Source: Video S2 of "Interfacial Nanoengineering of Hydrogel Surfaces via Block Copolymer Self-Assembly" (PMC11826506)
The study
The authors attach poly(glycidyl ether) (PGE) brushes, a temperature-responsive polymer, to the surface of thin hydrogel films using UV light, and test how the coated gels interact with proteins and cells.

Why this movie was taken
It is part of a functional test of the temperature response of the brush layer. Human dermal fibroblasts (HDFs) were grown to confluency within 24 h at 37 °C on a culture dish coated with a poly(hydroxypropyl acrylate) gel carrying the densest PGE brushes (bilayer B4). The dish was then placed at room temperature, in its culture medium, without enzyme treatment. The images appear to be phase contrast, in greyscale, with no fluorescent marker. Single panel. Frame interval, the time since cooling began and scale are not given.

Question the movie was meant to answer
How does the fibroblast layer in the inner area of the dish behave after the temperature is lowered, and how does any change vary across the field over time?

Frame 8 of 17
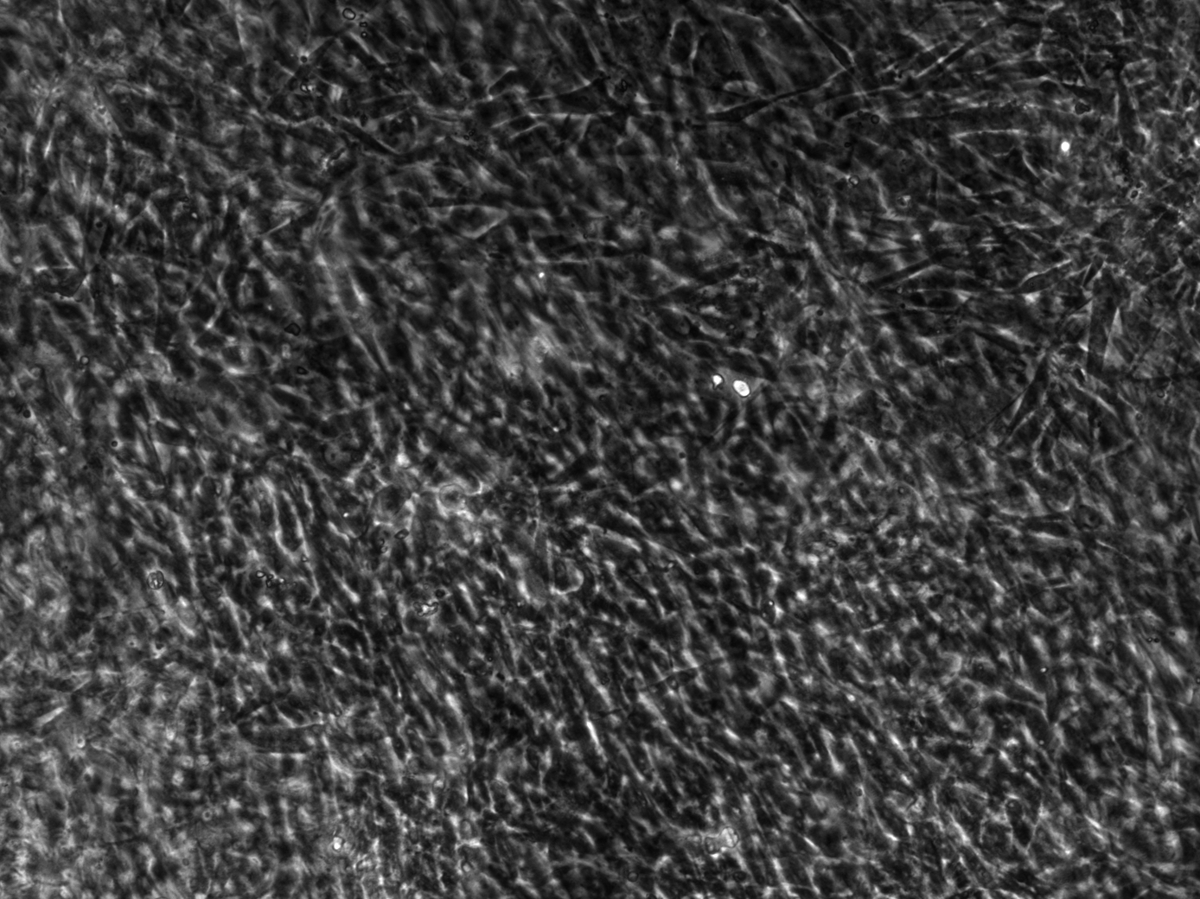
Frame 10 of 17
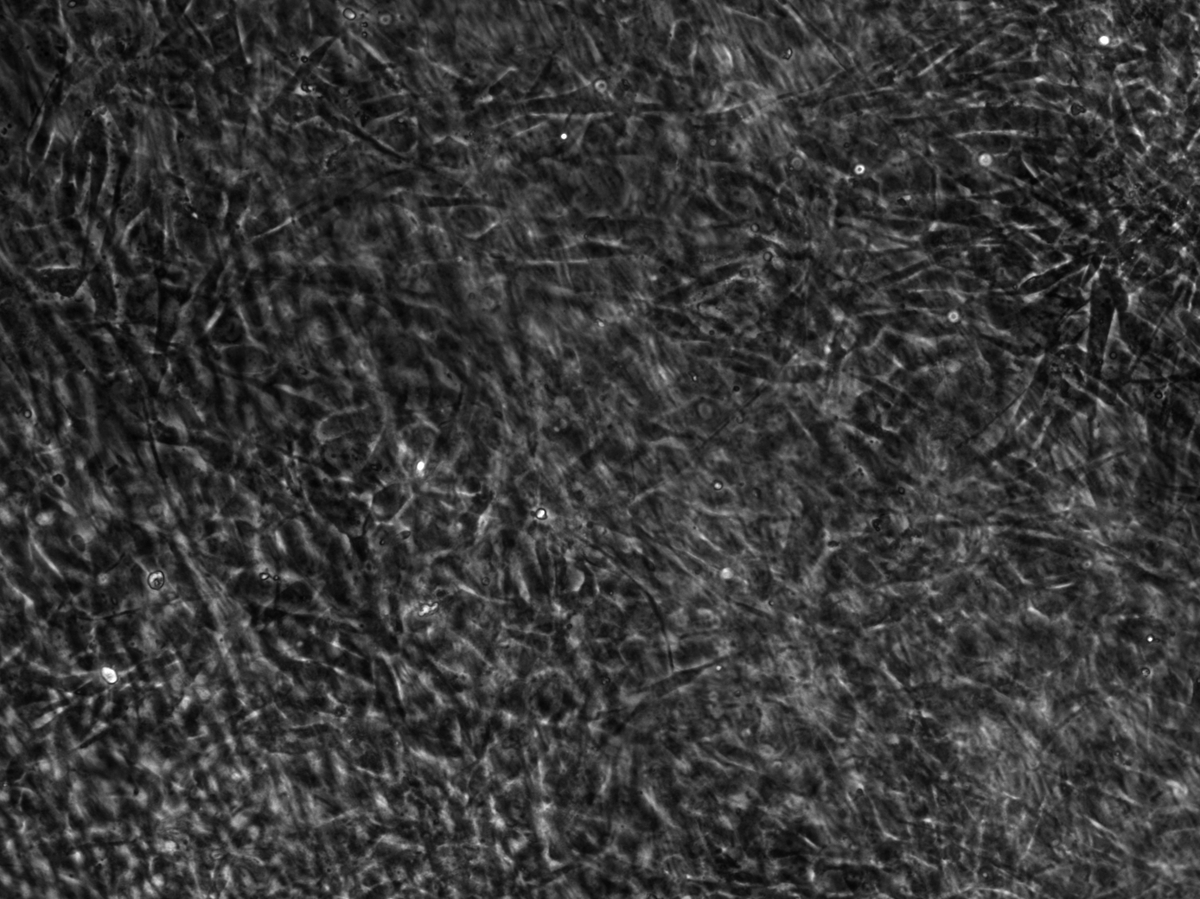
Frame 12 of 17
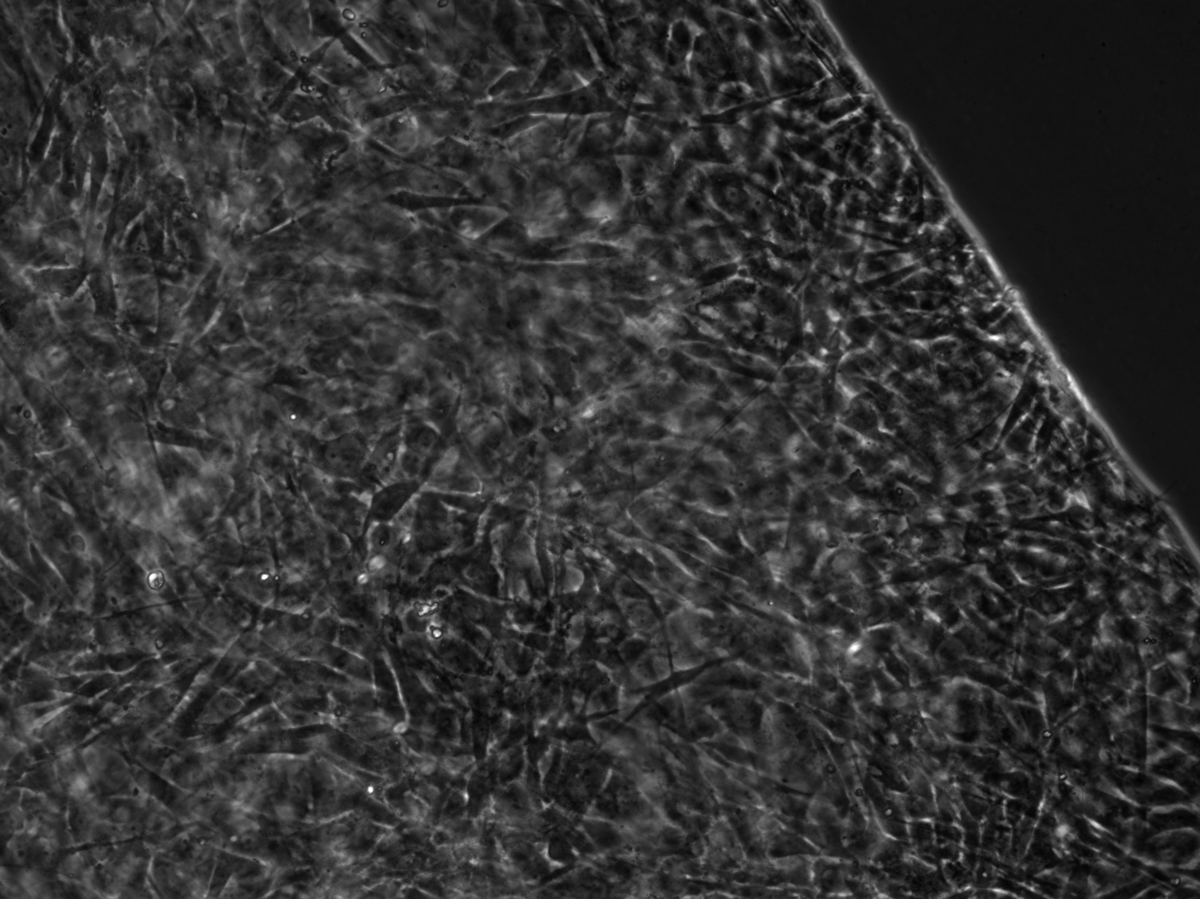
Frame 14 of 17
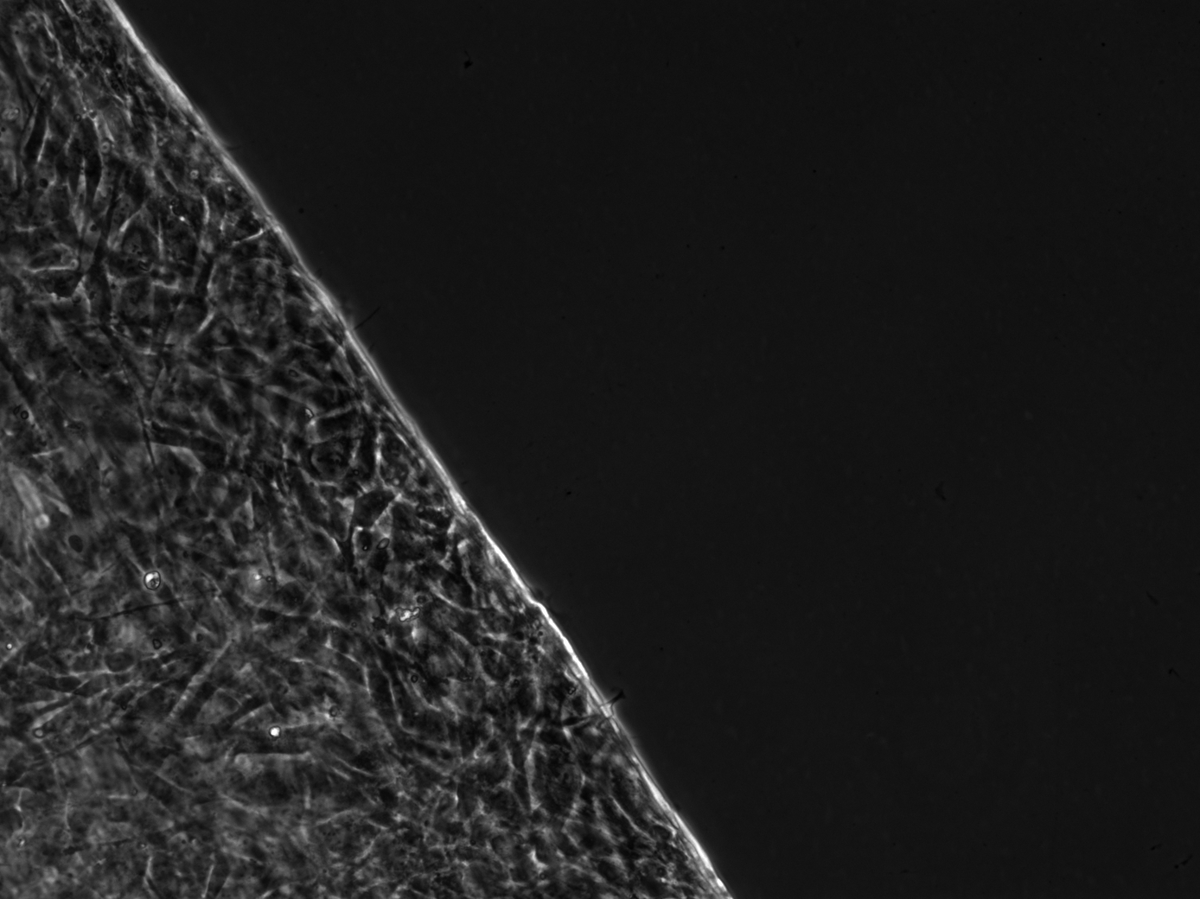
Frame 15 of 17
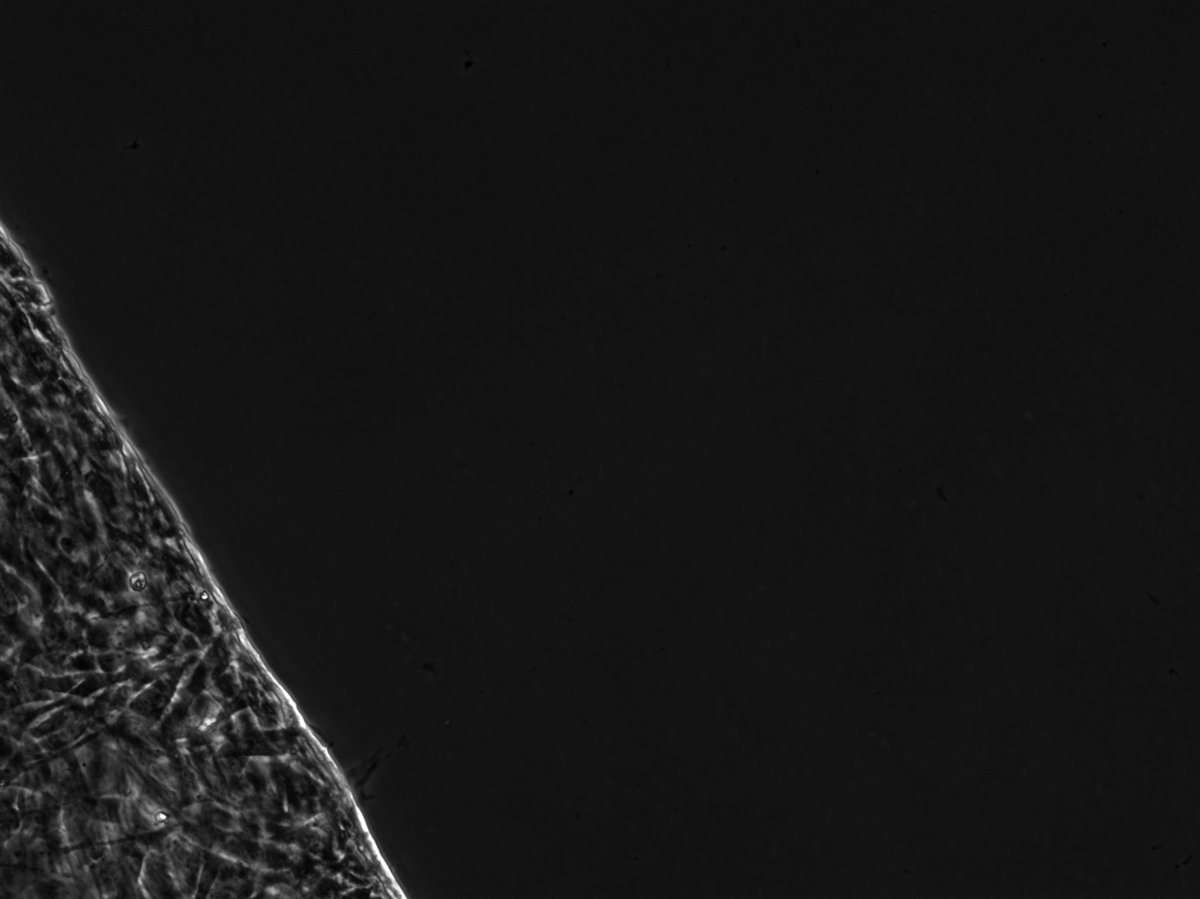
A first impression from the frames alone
Cells ahead of the front are shortened along the peel direction, not stretched. Seen: cells near the front shift away from the bare side by about one rounded-cell diameter, while cells farther ahead barely shift. Near cells moving toward nearly stationary far cells means the layer is compressed along the peel direction just before release; the spacing between landmarks such as the rounded cell and the bright cluster falls slightly in frame 14. The notes say strain is local but not what sign it has. Inference: a flap folded back through 180 degrees would pull its root forward and give this sign. So would a prestressed sheet relaxing inward from a newly freed edge, or a narrow zone already unbonded but still lying flat. The decay length would measure how stiffly the brush and gel still hold the sheet. Sliding on the brush cannot be told from shear of the gel under the cells.

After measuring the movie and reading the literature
Cell layer shortens before it peels off
In one film of a skin fibroblast sheet peeling off a cooled dish, the still-flat cells just ahead of the peel line have already moved forward and are packed about a fifth shorter along the peel direction, as a stretched layer losing its grip would be.

First, what is missing: there is no warm control, drug, contact imaging, scale or frame interval, so the cause is untested. What is seen is one peeling front, plus one companion movie.

When cooled, a confluent fibroblast layer rolls off its dish behind a moving front. The first reader claimed that cells ahead of the front are shortened along the peel direction. They are. Frame 1 shows part of the layer before the flap covers it, giving clean templates. Up to frame 12 that part stays still within about a pixel, and bare-dish marks stay put. Near the front, 50 of 50 matched, non-overlapping patches moved forward, and 47 passed a forward-backward check; but 130 of 180 attempted patches were unreadable. In frame 14 the shift falls from 29 px at 25-50 px from the front to 1 px at 400-500 px. Strain along the front normal is -0.23 at 30-90 px, against -0.005 along the front. The movement is tilted 15-25 degrees from the normal. An exponential beats a sharp hinge in four of four frames; amplitude and decay length vary along the front.

In Video S1 the layer starts with a free margin and no folded flap in view, and cells inside it move inward in all but one of 364 patch readings over five frames. A flap is therefore not needed, though it may add in the main movie and a curled margin in S1 is not excluded. S1 also speaks against a simple picture: its profile is better fitted by a sigmoid in four of five frames, with less strain in the outermost strip. That strip may already be unbonded.

The best account is a stretched layer relaxing from a freed edge while remaining grip holds it farther in. The reader thought sliding could not be told from gel shear. The gel is about 15 nm dry, while shifts reach roughly 25 um if the field matches Fig 4b (inferred). Cells must slip or remake contacts, and the decay length cannot report gel stiffness.

The paper says only that detachment starts outside and progresses evenly; Fig 4b implies unmeasured shrinkage, and SI page 29 shows only attached cells. Strong shrinkage of released fibroblast sheets is known, and in 3T3 sheets survives actin drugs. Left as new is a local strain map ahead of one front. This is a real, mechanically expected effect: a new case of a known kind.

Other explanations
1. Folded flap pulls its root forward: right sign; but S1 shortens in frames 3-9 with no folded flap seen. A curled margin in S1 cannot be excluded. Sole cause ~10%, contributor ~30%.
2. Near strip already unbonded but lying flat: main movie is against a sharp version (hinge worse in 4 of 4 frames), but S1's flatter margin favours it (hinge worse than the exponential in 4 of 5 S1 frames, tied in frame 3). Contributor ~50%, alone ~15%. It is compatible with relaxing prestress.
3. Gel shear: ruled out by thickness unless the scale is wrong by over a hundredfold; <2%.
4. Friction, with zone width set by front speed: not separable in the main movie. In S1 the exponential width falls (161 to 86 px; 198 to 152 with another patch set) as amplitude grows, against simple diffusive spreading, but the exponential is not the best S1 model. ~35% for the nature of the grip.
5. Optical, drift or flap-tracking artefact: Zeiss Observer Z1 (inverted stand is general knowledge), static marks, agreeing references, forward-backward 47 of 50; <2%.
6. Match selection: 130 of 180 near patches were unreadable; a hidden set that did not move is unlikely given smooth fields, but is not tested. ~3%.

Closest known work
Nearest opened: PMC13274700 (passages). 3T3 sheets peel spontaneously from PDMS from the edges, shrink to ~0.7 of length, stall at pinned points; shrinkage survives Y27632, cytochalasin D and mycalolide B. Same: a sheet that relaxes when links break. Differs: whole-sheet size before and after; no displacement field ahead of the front in the passages read; no brush. Left as new: the local map of shortening ahead of a front, on one sheet.
PMC3724772 (opened, passages): human skin fibroblast sheets on a temperature-responsive dish contract to 4.9% of area; their pull is proposed to promote detachment. No front-scale measurement.
PMC4222451 (opened, passages): pre-tensioned tape detaches spontaneously above a critical pre-tension; theory only.
PMC11577427 (opened, passages): related thermoresponsive brush coatings; nothing on strain in passages seen.
PMC6398478 (abstract opening only): contractile stress drives epithelial detachment in curved tubes.

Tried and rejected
Drift; flap mistaken for attached layer; straight-front error (rms 2-6 px) as the cause of amplitude scatter; one decay length for the whole front (77-160 px by strip). Power law and hinge in the main movie.
Withdrawn after re-check: 'along the normal' (tilted 15-25 degrees), 'same decay in S1' (sigmoid better in 4 of 5 frames), 'every tracked patch' without its denominator (50 matched of 180 tried).
Noisy: frame 13 near strain -0.21+/-0.08. Loose matches also gave a few outlying shifts of 30-50 px far from the front in the raw plots, filtered out in a check. Low-score landmark matches in a check were ignored. Speeds not computed: no frame interval. Ten literature searches, some off-topic.

